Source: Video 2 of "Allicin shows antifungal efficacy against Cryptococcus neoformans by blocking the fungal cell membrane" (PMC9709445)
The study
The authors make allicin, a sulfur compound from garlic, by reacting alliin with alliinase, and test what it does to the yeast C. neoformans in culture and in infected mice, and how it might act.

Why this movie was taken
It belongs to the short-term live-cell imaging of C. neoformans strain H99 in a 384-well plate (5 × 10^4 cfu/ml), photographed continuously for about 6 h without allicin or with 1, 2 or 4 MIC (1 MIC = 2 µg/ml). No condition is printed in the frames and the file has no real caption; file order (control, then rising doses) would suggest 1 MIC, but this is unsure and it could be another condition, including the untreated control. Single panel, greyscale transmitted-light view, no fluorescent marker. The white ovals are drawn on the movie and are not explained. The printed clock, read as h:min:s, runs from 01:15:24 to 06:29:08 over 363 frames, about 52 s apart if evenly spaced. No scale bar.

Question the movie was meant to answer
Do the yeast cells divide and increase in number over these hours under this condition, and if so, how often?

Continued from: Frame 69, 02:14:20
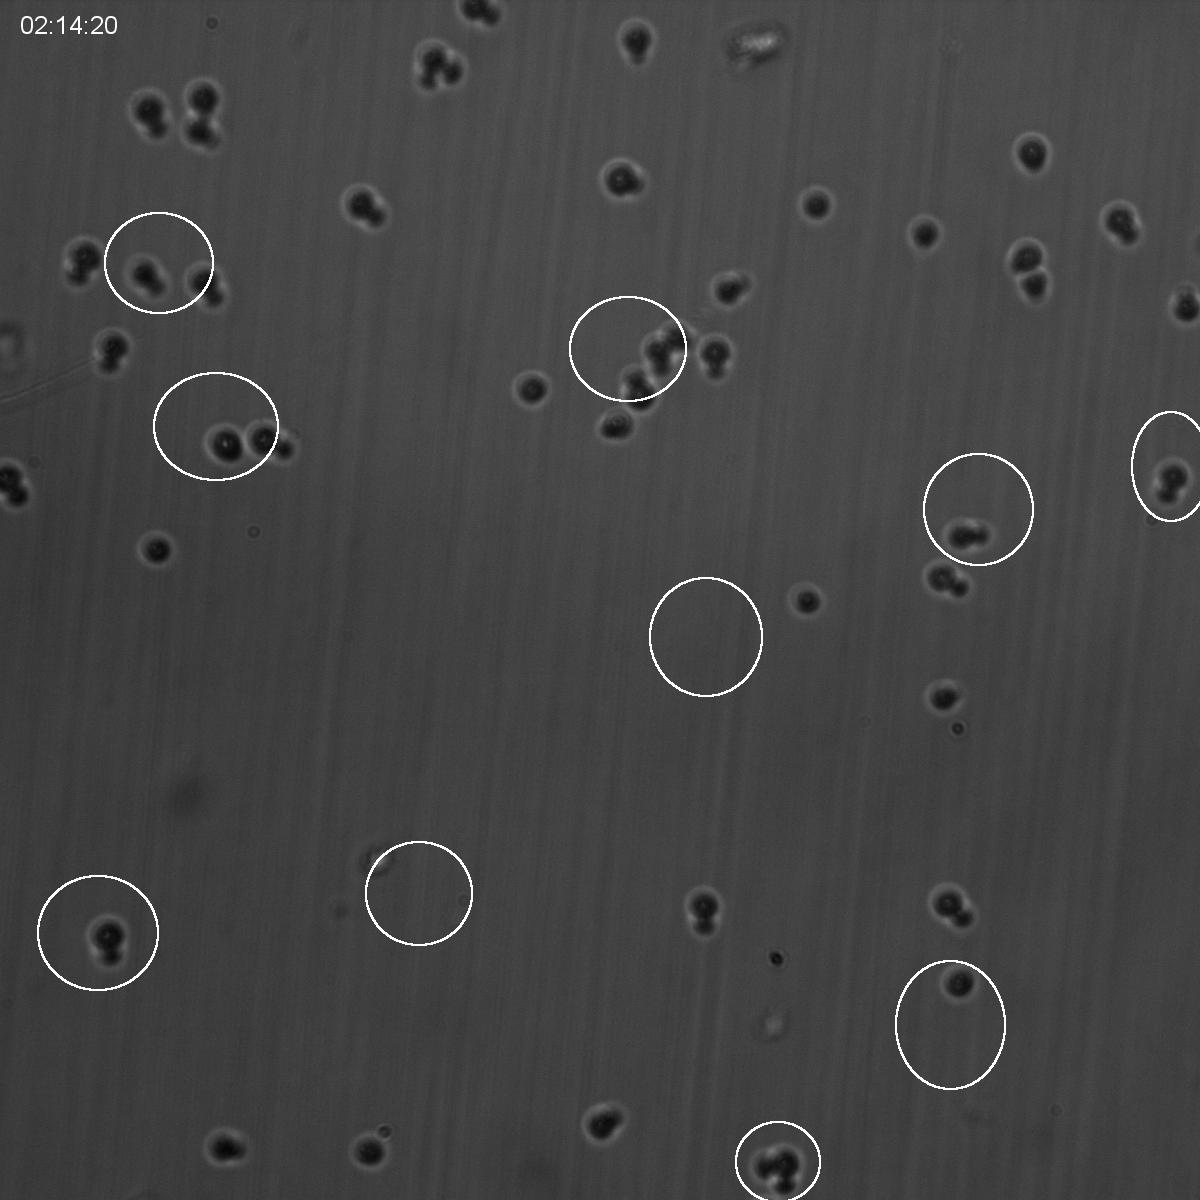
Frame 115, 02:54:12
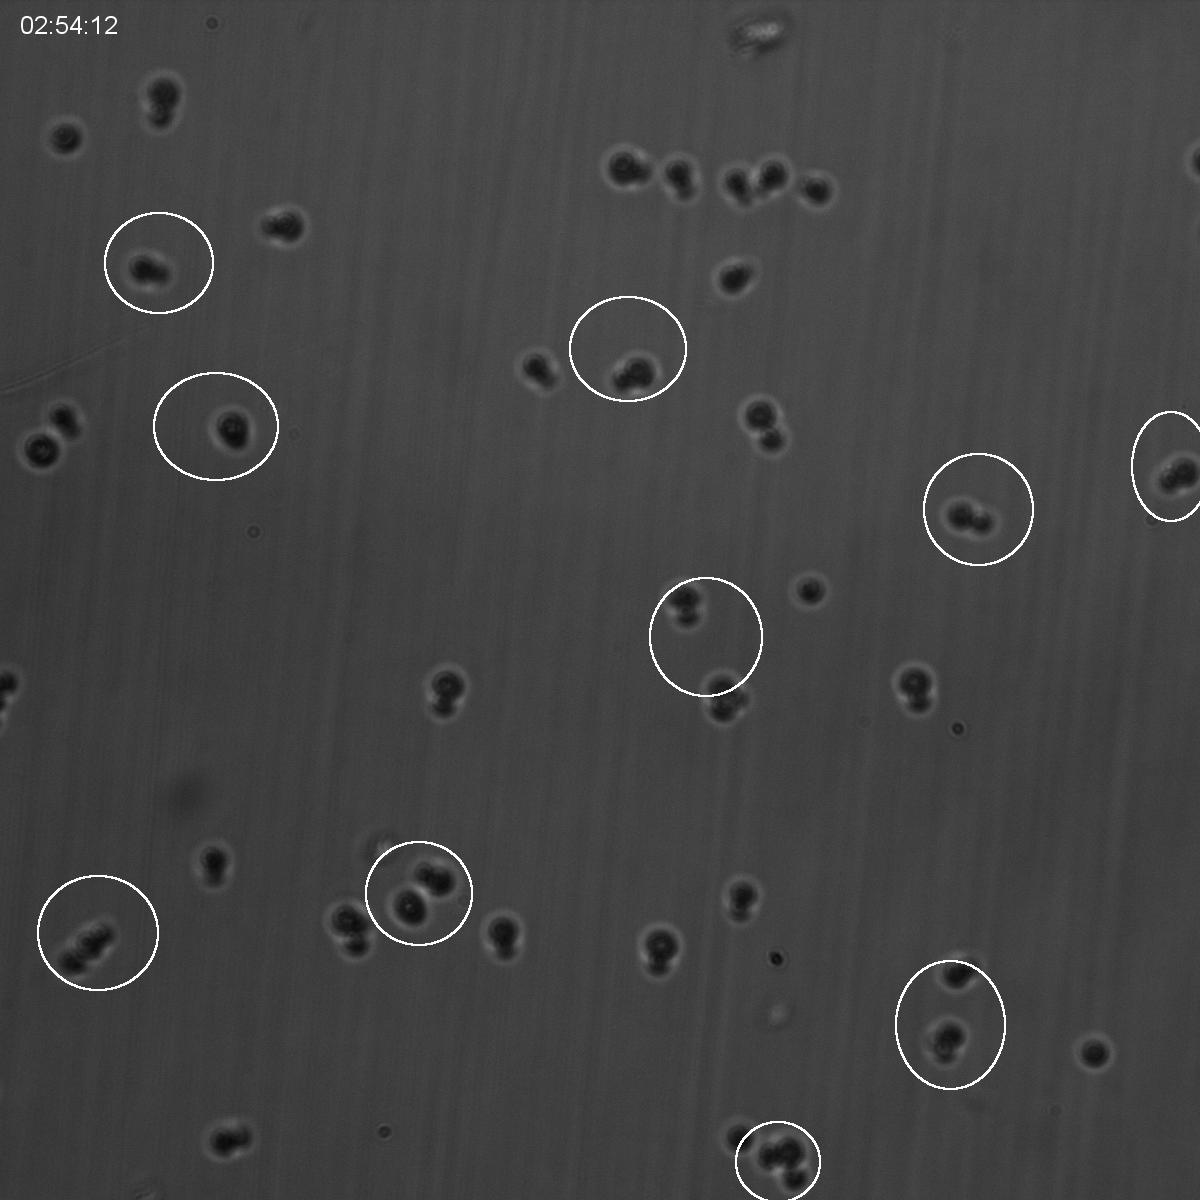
Budding starts in view in several cells that settled round, though I can follow no separation over these 40 minutes. The cell that lodges just left of the upper-middle oval at about 02:15 is round, gains a projection at its lower side by about 02:30, and carries a distinct bud by the end. A round cell anchored at the top edge of the lower-right oval does the same from about 02:25, and the round cell near the top, right of centre, puts out a bud at about 02:45, before newcomers crowd it. Localized wall growth after leaving G1 explains these.

Below it in the lower-right oval, a cell that drifted in budded gains another lobe beside its first bud from about 02:41, with no cell arriving, so a second bud can form while the first is still attached. The second left oval's cell, free of its visitor, keeps a lower bulge that is now broader, supporting the early bud suspected before. Older buds, such as the right-hand oval's, remain attached and are probably growing or awaiting septation.

Nearly all cells now carry buds, while the number of cell groups stays near 40. The chain by the upper-middle oval broke up and left, and the new groups in the lower-left and lower-middle ovals arrived by drift. The anchored cell right of the central oval remains round, in G1 or arrested.

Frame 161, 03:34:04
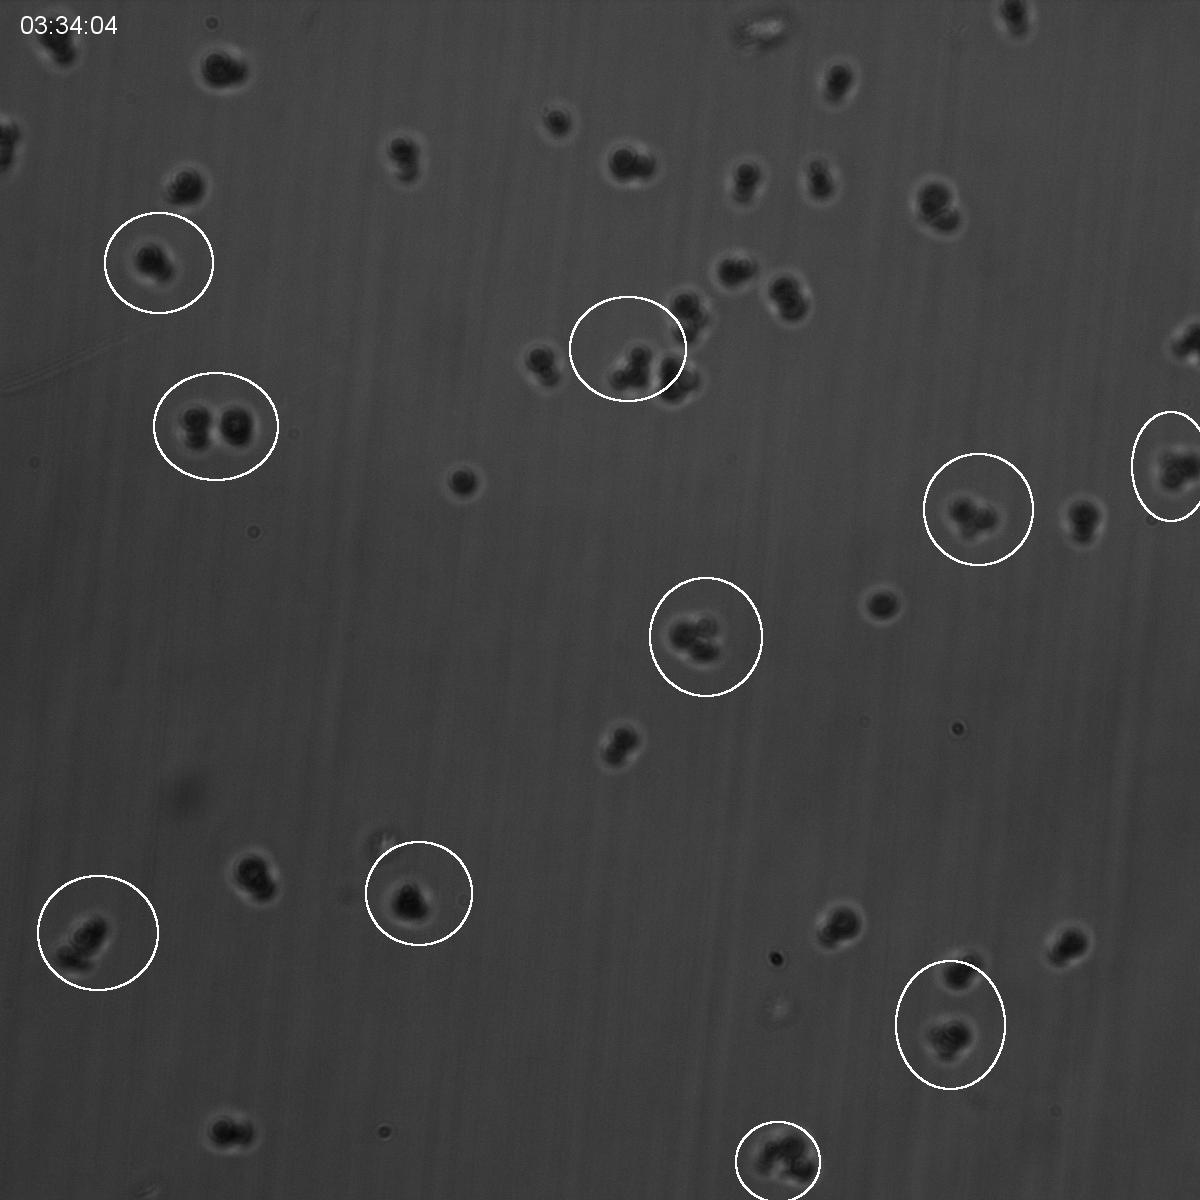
Some anchored yeast now start another round of budding before their daughters have left. In the right-hand oval, the mother with one bud gains a third lobe from about 03:20, with no cell seen arriving. Its first bud was already present at 01:51, about an hour and a half earlier, so the earlier nuclear division and septation are probably complete while the walls still adhere. The pair in the upper-middle oval also becomes three-lobed, by about 03:10, before drifting cells touch it, and the bottom oval's group spreads from about three lobes into an arc of more.

The central oval's group arrived by drift at about 02:57, but once stuck it gains a lobe steadily: a faint swelling at 03:04 is a distinct rounded lobe by 03:34, with no cell joining, so this is bud growth. The lower-right oval's cell also keeps its extra lobe. Groups remain near 40, so growth adds cell bodies within groups. I still cannot follow a separation.

The second-left oval's anchored cell shows a less distinct bulge beside a newly drifted-in budded cell, yet its outline keeps enlarging, so its suspected bud may have turned out of view. The cell right of the central oval lost its place after a drifting cluster reached it, still unbudded after nearly two hours, which ends that test of arrest.

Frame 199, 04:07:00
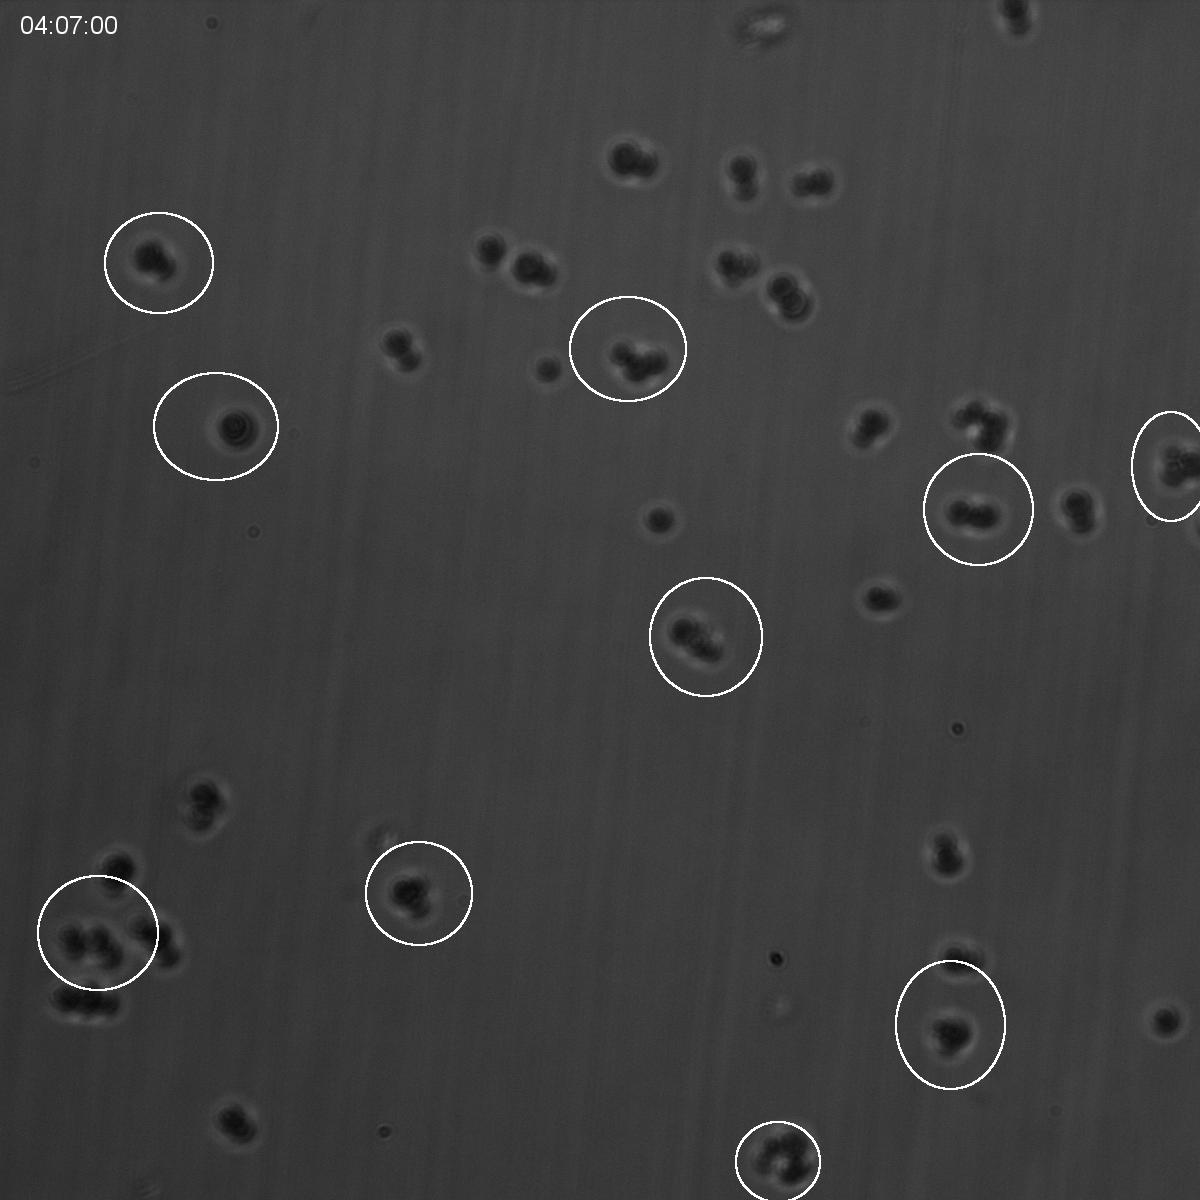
The yeast now give the best evidence yet of daughters coming free. Left of the upper-middle oval, the cell that settled round at 02:15 and budded in view parts from its daughter at about 04:02, within a minute of a budded cell drifting up to it. The larger mother leaves on the flow and the small round daughter stays stuck, so about an hour and a half separated visible bud and release. In the central oval, the upper lobe that grew in place comes away at about 03:54, a few minutes after a passing cell had brushed the group, then lingers and drifts off as a round cell. Septation was probably already complete in both, with flow or collision breaking the remaining wall adhesion.

Budding also begins again: a round cell that lodged right of the central oval at about 03:26 starts to elongate just before 04:00 and shows an early bud by the end.

The right-hand oval's third lobe is no longer distinct; it turns out of view as the group rolls, with no cell leaving. The second-left cell is alone and round in outline, but larger than before, so a bud stacked above or below it is possible as well as prolonged G1. The lower-middle cell looks more lobed without an arrival, consistent with budding. Groups fall to about 33 as flow removes cells, while the lower-left crowd forms largely by immigration.

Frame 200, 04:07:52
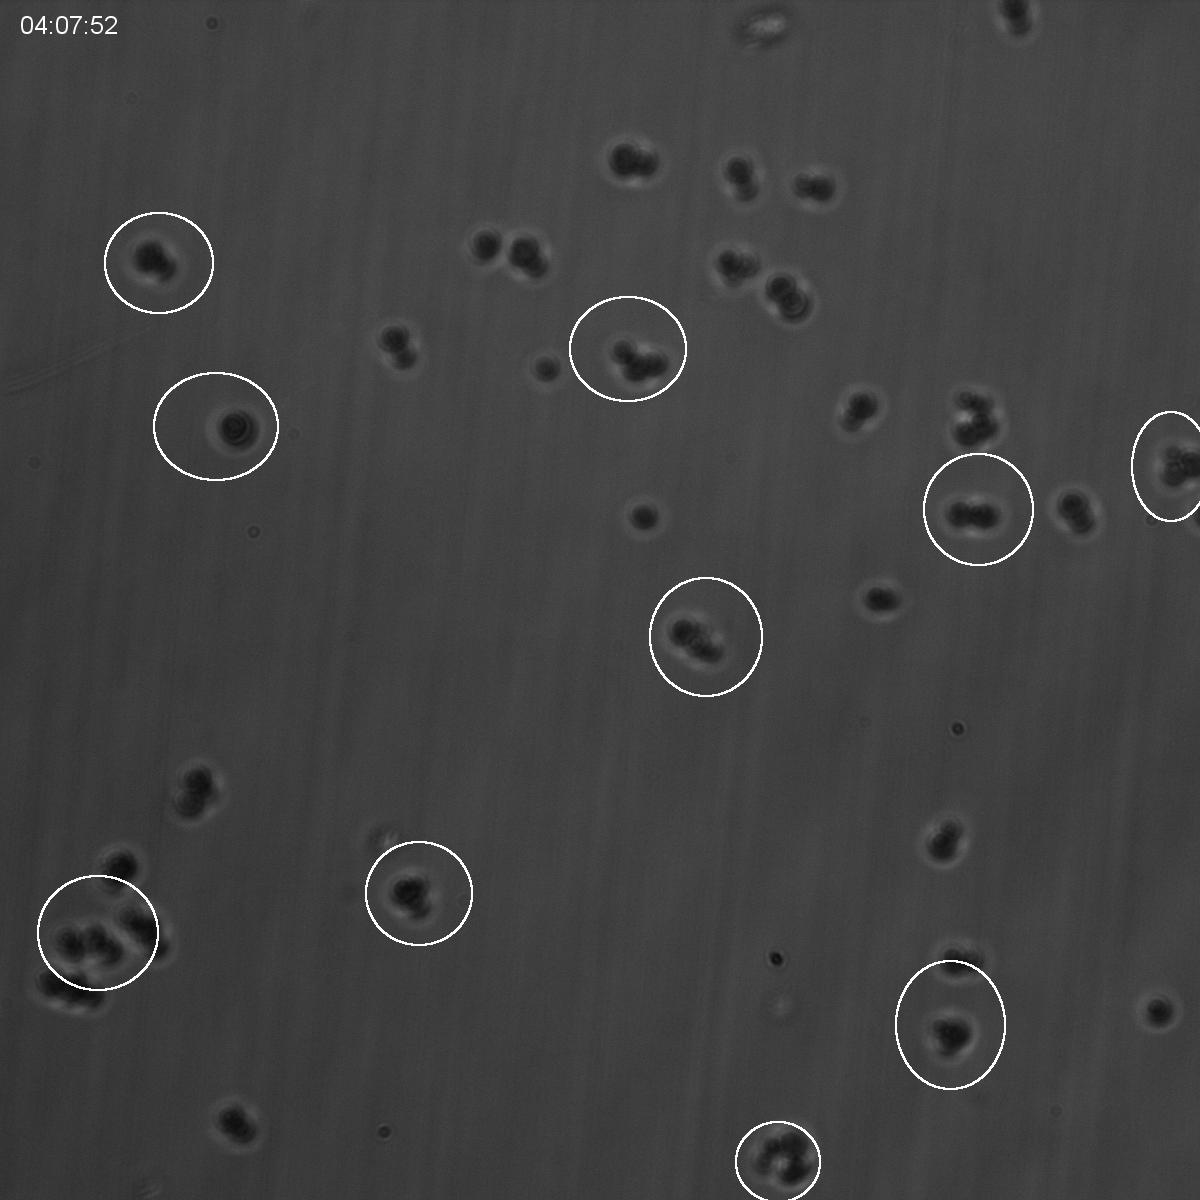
The yeast make no visible progress through budding in these 52 seconds, which is expected, but the drift supports the recent separations. The round cell that left the central oval's group keeps moving away while the group holds its place, so no wall bridge joins them now. It shows no bud, as expected of a new daughter in G1, though a bud could be hidden. The small round cell left of the upper-middle oval stays put, probably stuck to the well floor. The rounded cell and budded cell travelling together above it shift by different amounts, so they are probably neighbours rather than mother and daughter.

The multi-lobed group above the right-hand oval tumbles from an arch into a compact stack without breaking up, so its cells are still held by necks or wall adhesion. In the lower-left crowd, drifting groups slide along the stuck cells, adding contacts but no births.

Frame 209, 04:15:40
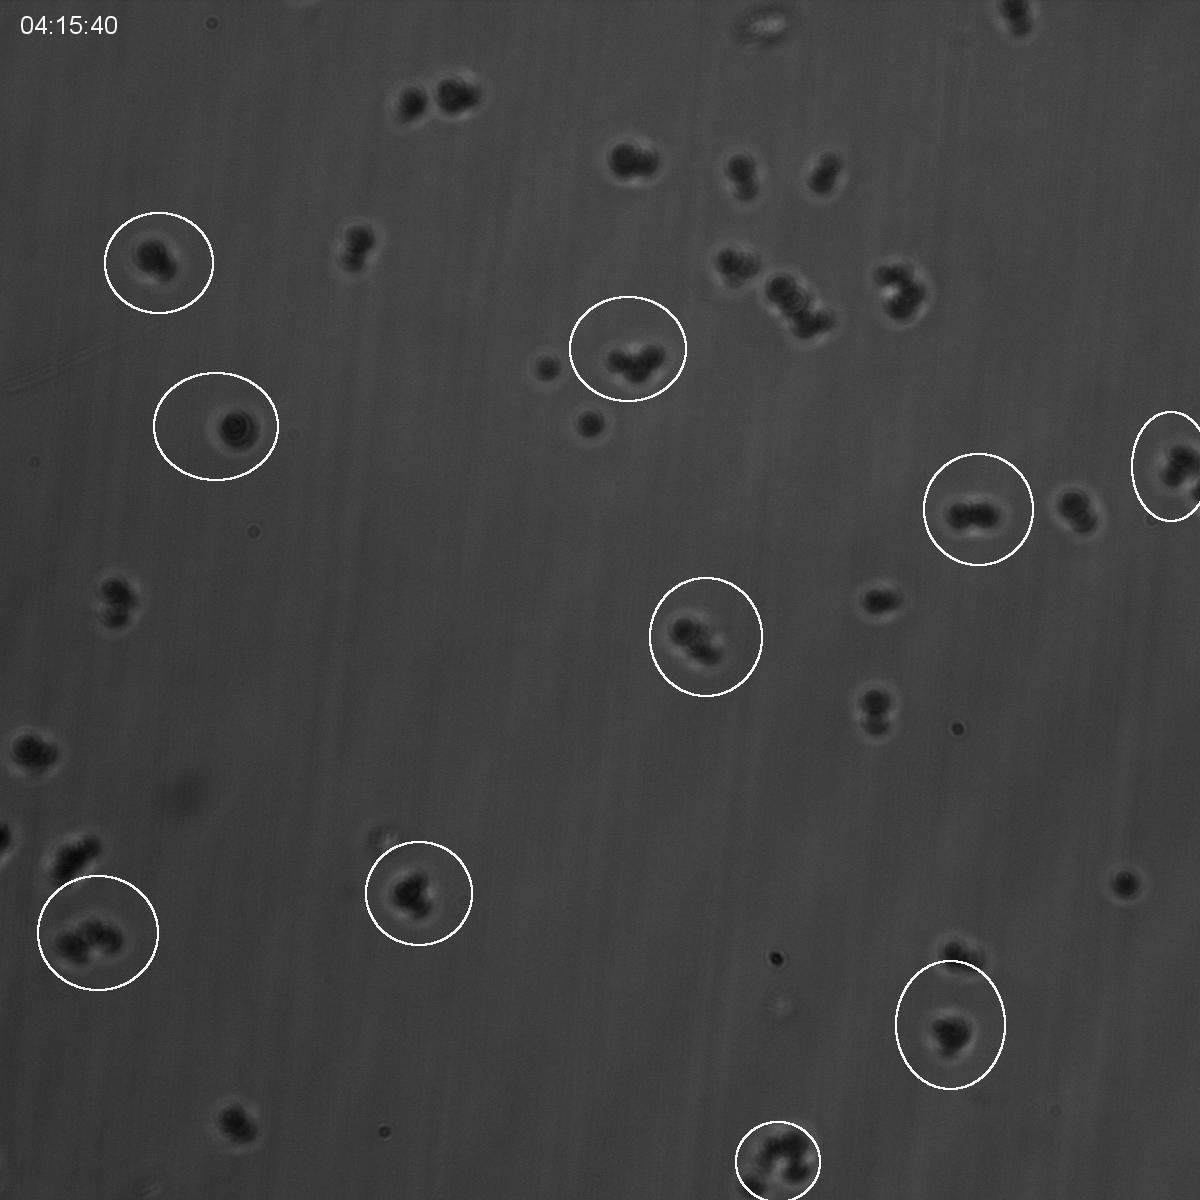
The yeast complete no new separation that I can follow in these eight minutes, but flow tests which cells are truly joined. The lower-left crowd comes apart: the outer groups slide past the anchored one and leave with their own lobes intact, while the anchored cells shift together and stay attached. Those contacts were therefore loose, confirming that immigration built the crowd. Likewise, the multi-lobed group above the right-hand oval travels away whole, and a drifting budded cell lodges against an anchored one near the top, lengthening a chain without any birth.

The round cell freed from the central oval's group drifts farther and still shows no bud, as does the small one left of the upper-middle oval; both fit newborns in G1, although this is too short to exclude arrest. The rounded and budded cells travelling together stay close while turning about each other. The rounded one is the mother that left the small stuck cell and the budded one is the passer-by that reached it, so they met by drift; weak capsule adhesion or shared flow, not a common wall, keeps them together. Anchored buds show little growth beyond changes in tilt.

